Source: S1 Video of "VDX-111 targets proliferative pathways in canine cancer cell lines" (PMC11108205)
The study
The authors expose a panel of 30 canine tumour cell lines to VDX-111, a vitamin D analogue, and test growth, cell death, migration, gene expression and signalling. Three lines were chosen for live imaging, with one video each.

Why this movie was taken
It shows Bliley cells, a canine bladder transitional cell carcinoma line, in 100 nM VDX-111. Cells carry NucLight Red (red, used to count cells) and the medium contains 100 nM YOYO-1 (green, a cell death indicator). Cells were plated at 1000 per well in a 96-well plate, left overnight to adhere, then given drug and dye. Single panel, red and green over a grey image of the cells, taken on an IncuCyte Zoom. The methods give one image every 6 h after drug addition; the printed clock runs from day 0, 0:00 to day 3, 0:00. Scale bar 300 µm; field 1.70 x 1.27 mm. There is no untreated control in this file. The paper does not comment on the green haze at the frame edges.

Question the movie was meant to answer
How do the number of red cells and the amount of green death signal behave over time in this line at 100 nM VDX-111?

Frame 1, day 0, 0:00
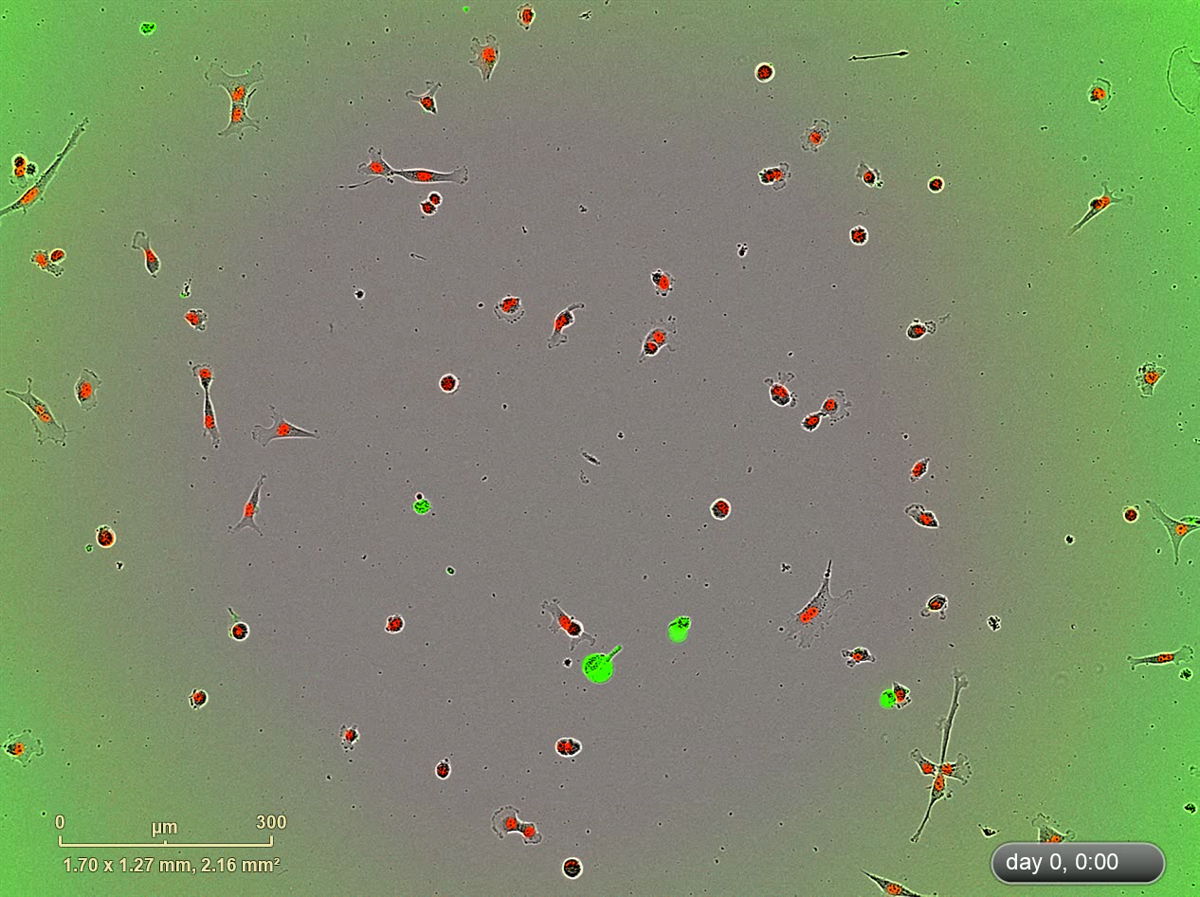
These are Bliley cells, a carcinoma line from the canine bladder lining, grown as a sparse adherent layer. Such cells normally attach, spread on actin-rich protrusions, crawl, and round up briefly to divide. NucLight Red marks their nuclei, so its count follows cell number. YOYO-1 cannot cross an intact plasma membrane, so it lights up DNA only once a cell has become leaky, often late in death. Vitamin D compounds typically act through the vitamin D receptor, changing transcription and slowing the cell cycle over hours to days. The experiment asks whether, at 100 nM VDX-111, this population still expands, stalls or dies.

At the start, roughly 70 labelled nuclei are scattered with ample free space. Many cells have anchored and polarised, with ruffled edges or long processes, while others remain round, probably still attaching, entering mitosis or in poor health; one frame cannot separate these. Close pairs may be recent daughters or neighbours that landed together.

Only a handful of compact bodies bind YOYO-1 strongly, and those in the close-up lack a clear NucLight nucleus. They are probably cells or remnants lost during plating, too early to blame on the drug. The diffuse peripheral signal crosses empty substrate, so it is background rather than death.

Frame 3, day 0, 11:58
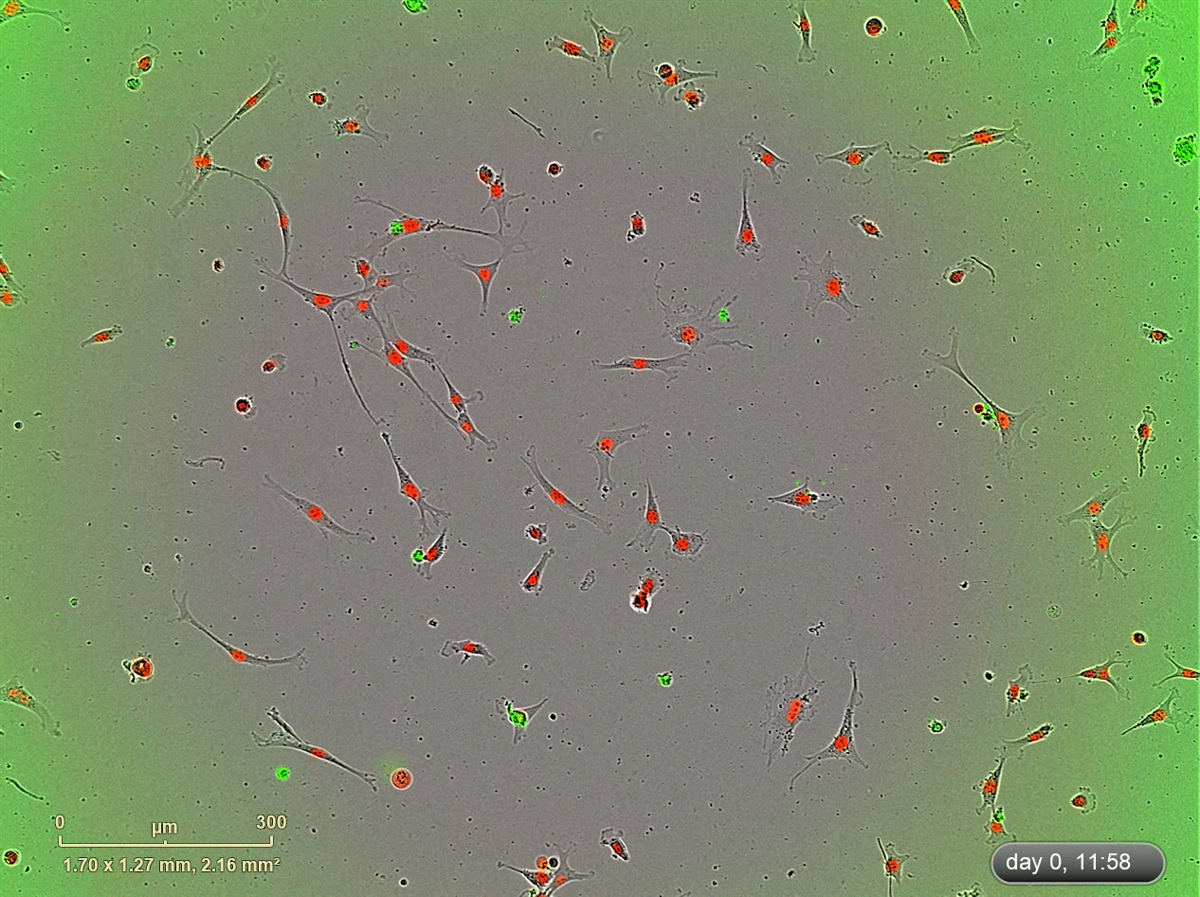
The Bliley cells finish settling and become motile: most of the rounded cells are gone by about 12 h, replaced by spindle-shaped and multipolar cells with long processes. That change was already clear by 6 h, which suggests much of the early rounding was incomplete attachment. Actin-driven protrusion and new adhesions probably drive the spreading. Cells have also rearranged, some now touching in a loose chain. Six-hour gaps prevent tracing most paths.

NucLight-positive cells rise from roughly 70 to the high 80s. Some division is likely, but no mitosis can be followed, and the field itself shifted by about 100 µm after 0 h, so different cells may be in view. One broad, flat cell holds two nuclei at both 6 and 12 h without splitting, so it is probably binucleate.

YOYO-1 signal remains confined to a few cells and small bodies. One spread cell overlapped by YOYO-1-positive material at 6 h has pulled in somewhat by 12 h, yet a cell in the same place still has processes and NucLight signal beneath a brightly positive lump. Debris riding on a live cell fits better than death. One large body positive at 0 h can be followed on the substrate, and its stained area falls to about a quarter, probably as its DNA leaks away or degrades. YOYO-1 signal is therefore lost as well as gained.

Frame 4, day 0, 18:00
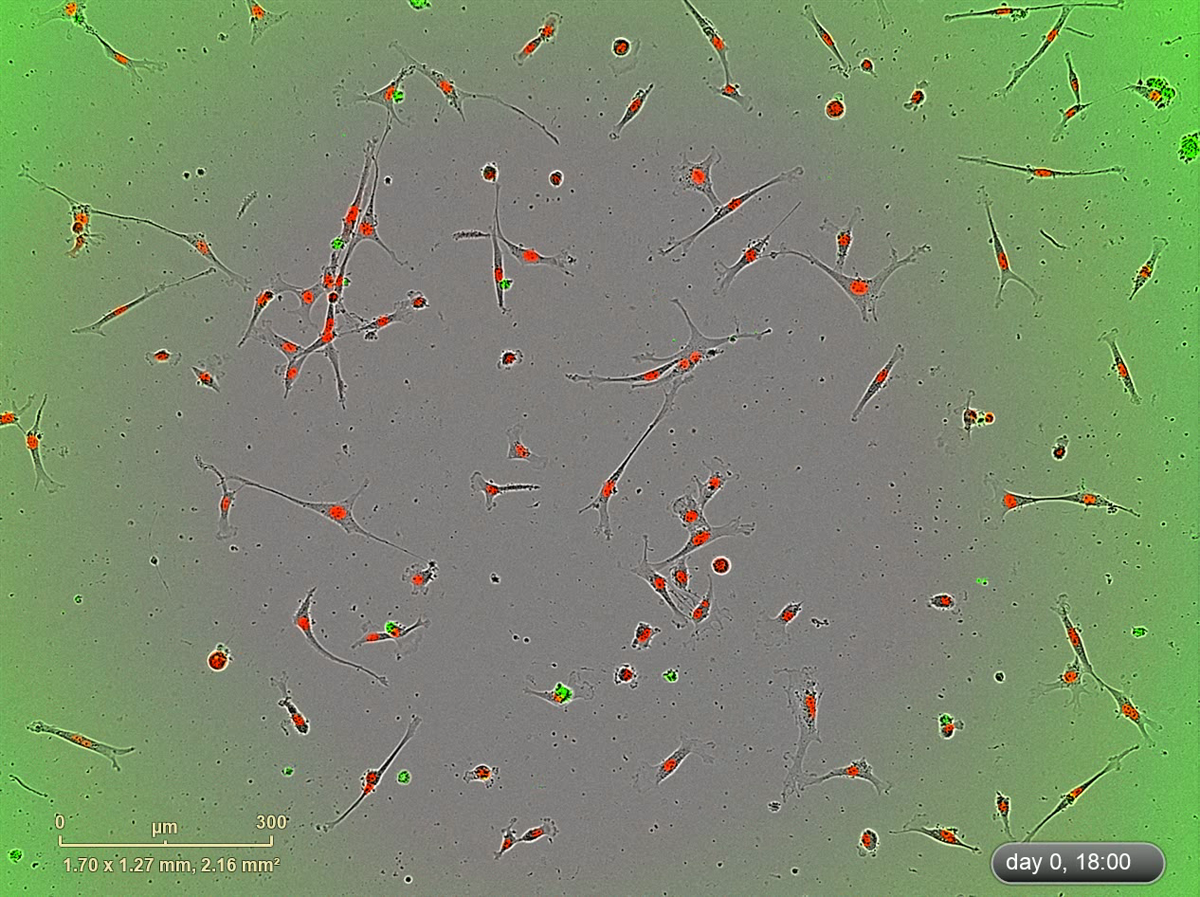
The Bliley population is still expanding slowly and moving actively at 18 h, so 100 nM VDX-111 has neither immobilised it nor killed it in bulk. NucLight-positive cells rise from the mid-80s to roughly 95, though migration into the field could contribute. Paired nuclei within closely joined cells suggest recent division, but overlapping neighbours or a binucleate cell would look alike. The smooth round cells with intact NucLight signal could be entering mitosis or detaching.

Spread cells keep remodelling: the chain seen at 12 h has become a tighter cluster, and another loose group has formed near the centre. Actin-driven crawling and transient contacts probably produce this, without a continuous epithelial sheet.

YOYO-1-positive bodies remain few, and several sit against elongated cells with well-defined NucLight nuclei. Near the compact positive cell noted at 12 h there is now a spread cell with overlapping YOYO-1 signal; if it is the same cell, attached debris is likelier than death. Without an untreated control, slowed growth cannot be judged.

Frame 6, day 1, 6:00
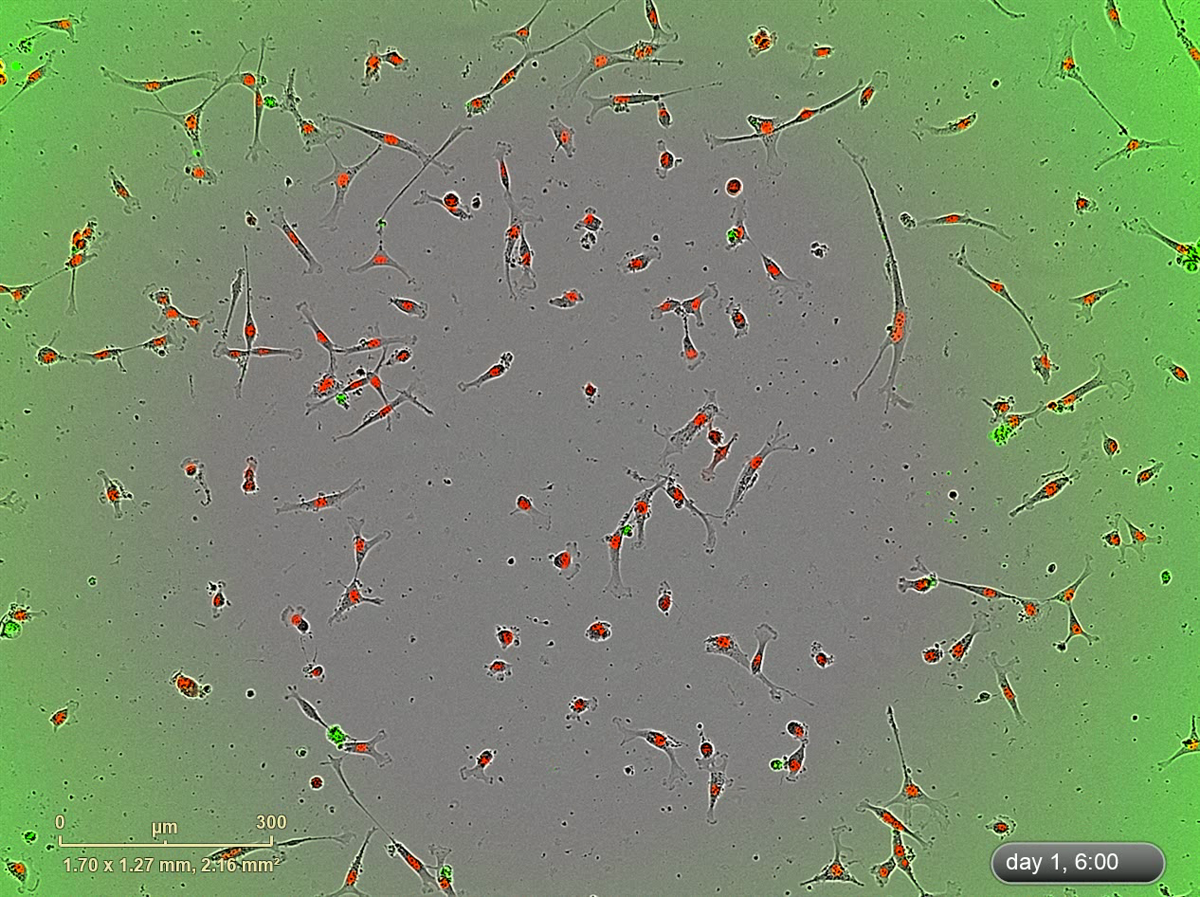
The Bliley population is still growing, and faster than over the first 18 h: NucLight-positive cells rise from roughly 95–100 to about 145–150 by 30 h. If that were all division, the doubling time would be near 20 h, against roughly 30 h over the first 18 h, so the slow start probably reflects recovery from plating rather than a stall caused by VDX-111. Tight rounded doublets at 24 h look like late mitosis or new daughters, although no single division can be followed and migration into the field could add cells.

Many cells are now short and compact with ruffled edges, fitting young daughters that are respreading, but partial retraction under drug would look similar. Others remain highly stretched. The earlier clusters have loosened into new small groups, so adhesions still turn over and cells still crawl.

YOYO-1-positive bodies stay scarce, roughly a dozen, often stuck to cells with intact nuclei. Detectable death is therefore not keeping pace with cell gain, though bodies can wash off or hide in the peripheral background.

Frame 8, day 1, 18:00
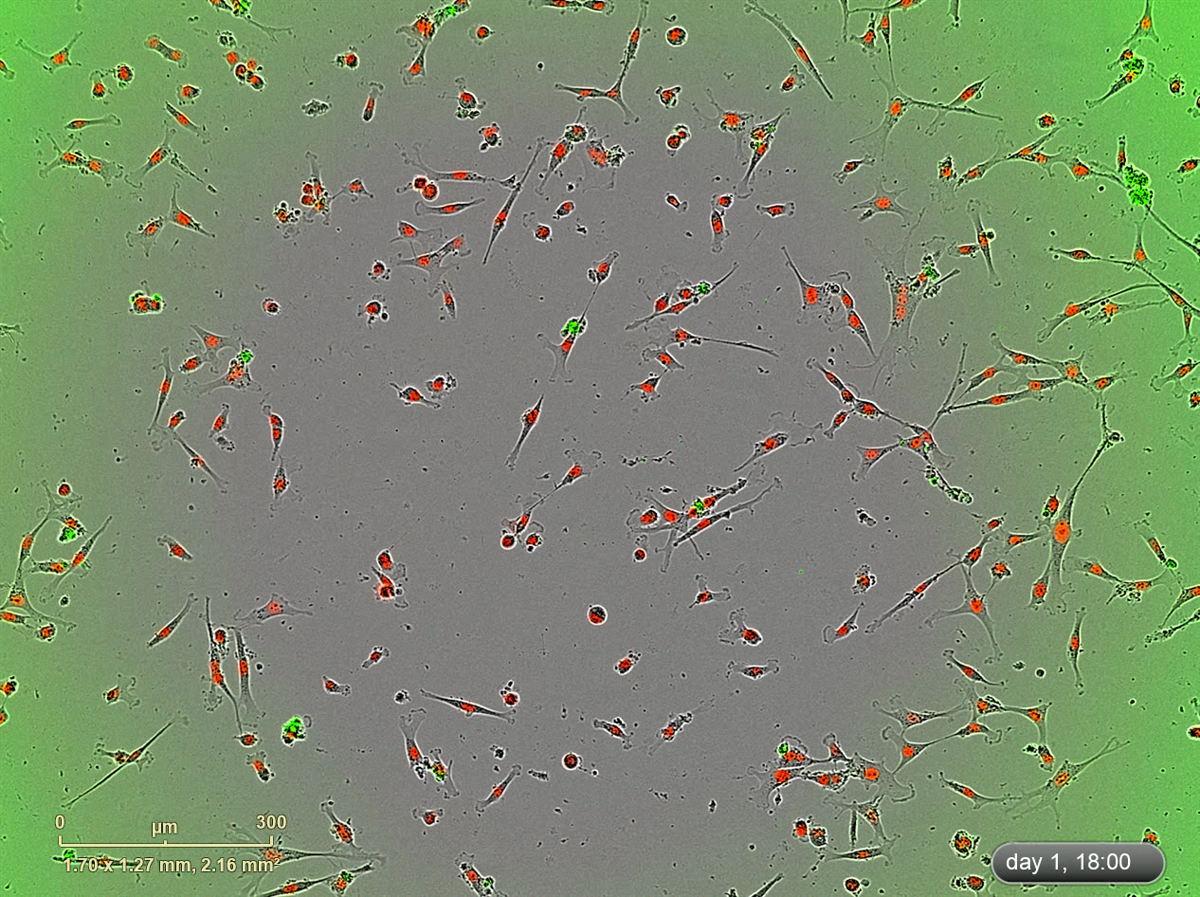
The Bliley population keeps expanding at much the same pace. NucLight-positive cells rise from about 145–150 to roughly 220–230 by 42 h, so the doubling time, if division accounts for the gain, is still near 20 h and VDX-111 has not produced an obvious stall. Tight pairs of rounded, NucLight-positive cells fit late mitosis or newborn daughters, though none can be followed through division.

As free space shrinks, cells meet more often and form loose strings and small islands, joined by long processes rather than a sheet. A few cells are broad and flat with large nuclei, and one appears to hold several nuclei, so polyploidy or failed division is possible.

YOYO-1-positive bodies number nearly 20, slightly more than at 30 h, but their share of the growing population has if anything fallen. Many are lumpy clusters resembling apoptotic fragments, often stuck to neighbours with clear nuclei. One compact cell with both signals may be dying. Similar blebbed clusters lacking YOYO-1, already present at 36 h, suggest that some damaged cells or fragments still have sealed membranes, so the dye may undercount death.

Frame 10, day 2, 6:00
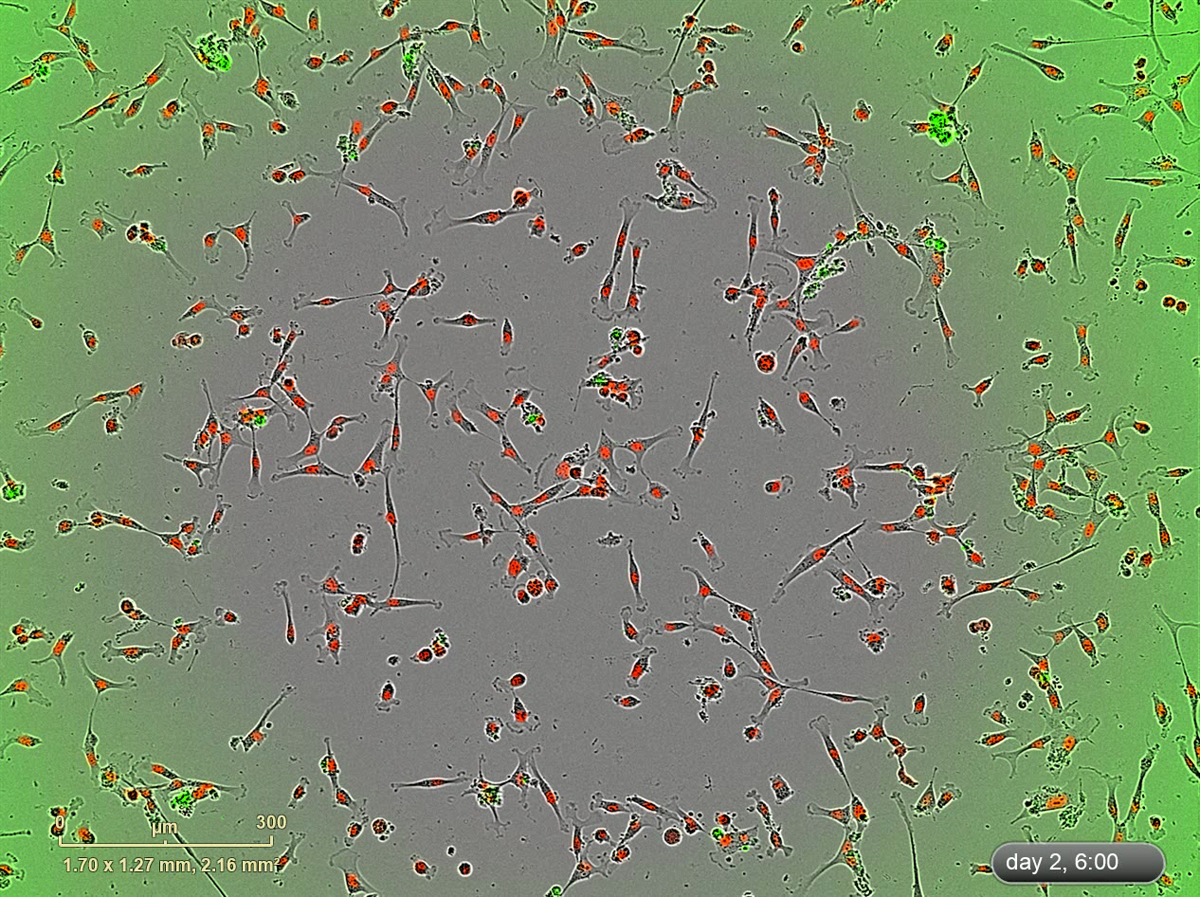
The Bliley population keeps growing exponentially under 100 nM VDX-111. NucLight-positive cells rise from about 220–230 to roughly 350–370 by 54 h, with gains in both 6-h steps. If division accounts for this, the doubling time is 17–18 h, no longer than before, so neither drug nor crowding has visibly slowed growth. Many tight pairs and several large, smooth round cells with clumpy NucLight signal are consistent with continuing mitosis, though rounding before death could look similar.

Denser cells meet more often and join into larger branching islands, while others remain spindle-shaped and apart. They still form no sheet, probably because motility outweighs stable cell-cell adhesion.

YOYO-1-positive bodies number perhaps 20–25, a smaller share of cells than at 42 h because the cells have multiplied faster. Lumpy positive material clings to groups with clear nuclei. The brightest mass, if it is the same one, has shifted by roughly 260 µm relative to the substrate and now sits among cell processes, so crawling cells may be hauling debris. YOYO-1 beside a NucLight nucleus therefore need not mean that cell is dying.

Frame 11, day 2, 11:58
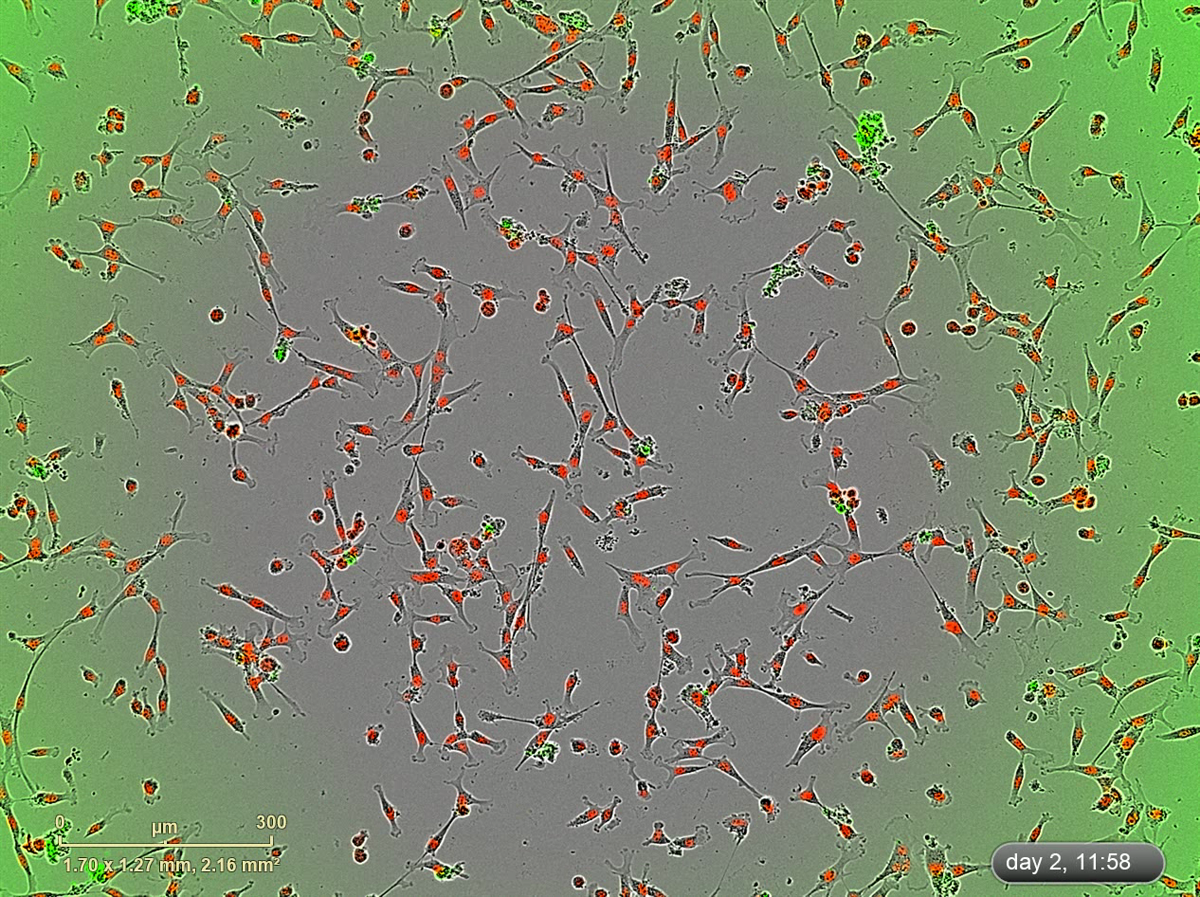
The Bliley population is still expanding at 60 h, with NucLight-positive cells up from about 350–370 to roughly 410–440. Crowding makes this count rougher, but growth since 42 h still fits a doubling time of about 20 h if division supplies the gain. Any brake from 100 nM VDX-111 is therefore too weak to see without a control. Smooth, round cells with clumpy NucLight signal, some paired, are consistent with continuing mitosis. A few are unusually large, perhaps polyploid cells dividing or failing to divide, though rounding before death remains possible.

Neighbouring cells now form longer strings and, in places, lie side by side as spindles, probably because motile cells guide one another on contact. Open substrate remains and no sheet forms.

YOYO-1-positive bodies number about 25, so visible death still lags behind cell gain. The brightest mass, if the same, has moved about 100 µm and still touches cell processes, which fits hauling, though drift could also move it. Blebbed clusters with little or no YOYO-1 persist, so the dye may still undercount damaged cells.

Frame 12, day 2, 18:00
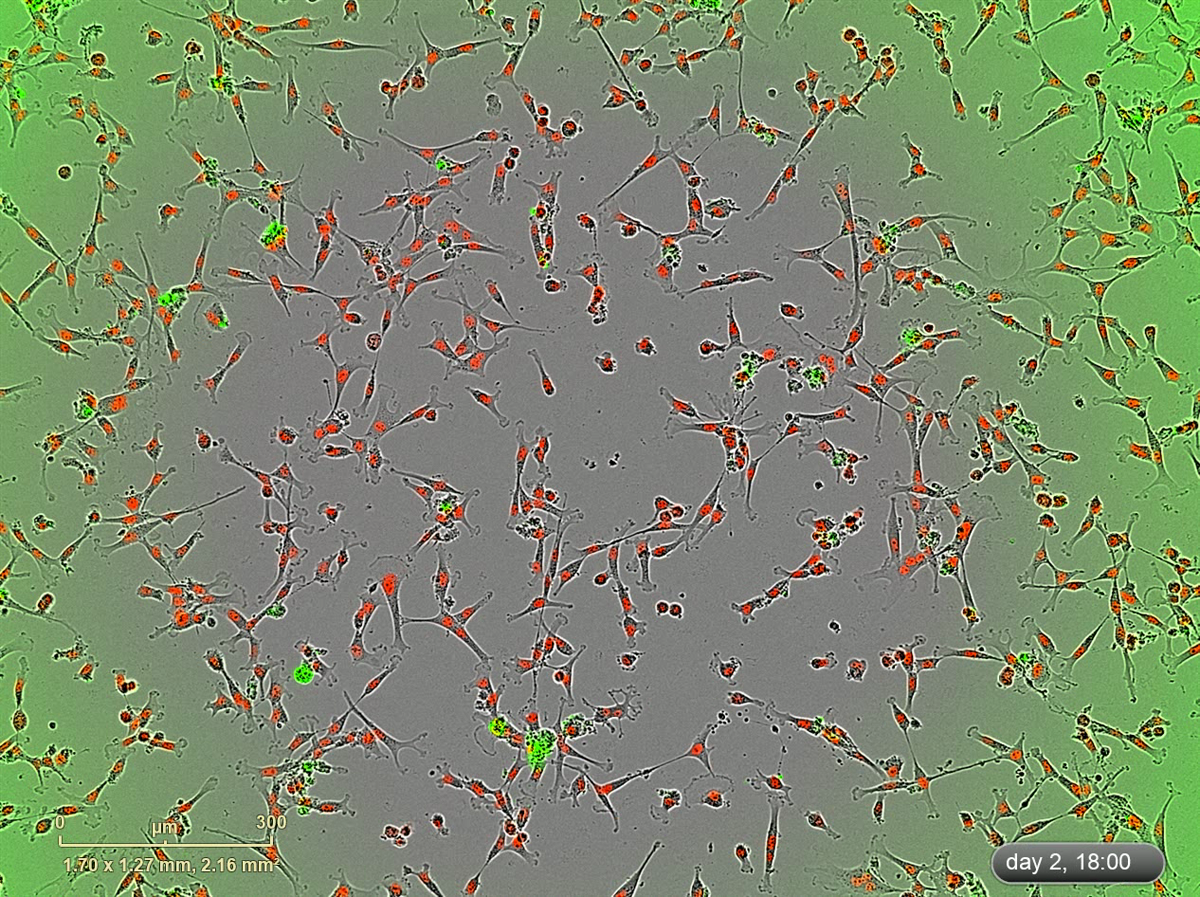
Death becomes clearly more visible between 60 and 66 h while the Bliley population keeps growing under 100 nM VDX-111. The area stained by YOYO-1 nearly doubles and positive bodies rise from about 25 to about 40, whereas NucLight-positive cells grow by only a quarter, from roughly 410–440 to 520–550. For the first time in about two days, death signal rises faster than cell number. The positive bodies are still few compared with the cells gained, so the doubling time, if division supplies the gain, remains under a day.

One smooth, round, cell-sized body carries strong YOYO-1 signal without NucLight, which fits a whole cell that became leaky and lost its nuclear reporter. The brightest mass now lies where a blebbed, barely stained cluster sat at 60 h. That cluster has probably lost its membrane seal, as apoptotic fragments do when nothing clears them, although fresh debris could have joined it. The former brightest mass is gone from its own place, about 1 mm away, so the new one is probably separate. Crowding, nutrient depletion, drug and simple lag after earlier deaths could all explain the rise.

Small, rounded NucLight-positive pairs, some standing apart from other cells, fit recent division. Spread cells have regrouped into new strings and small islands, so crawling continues.

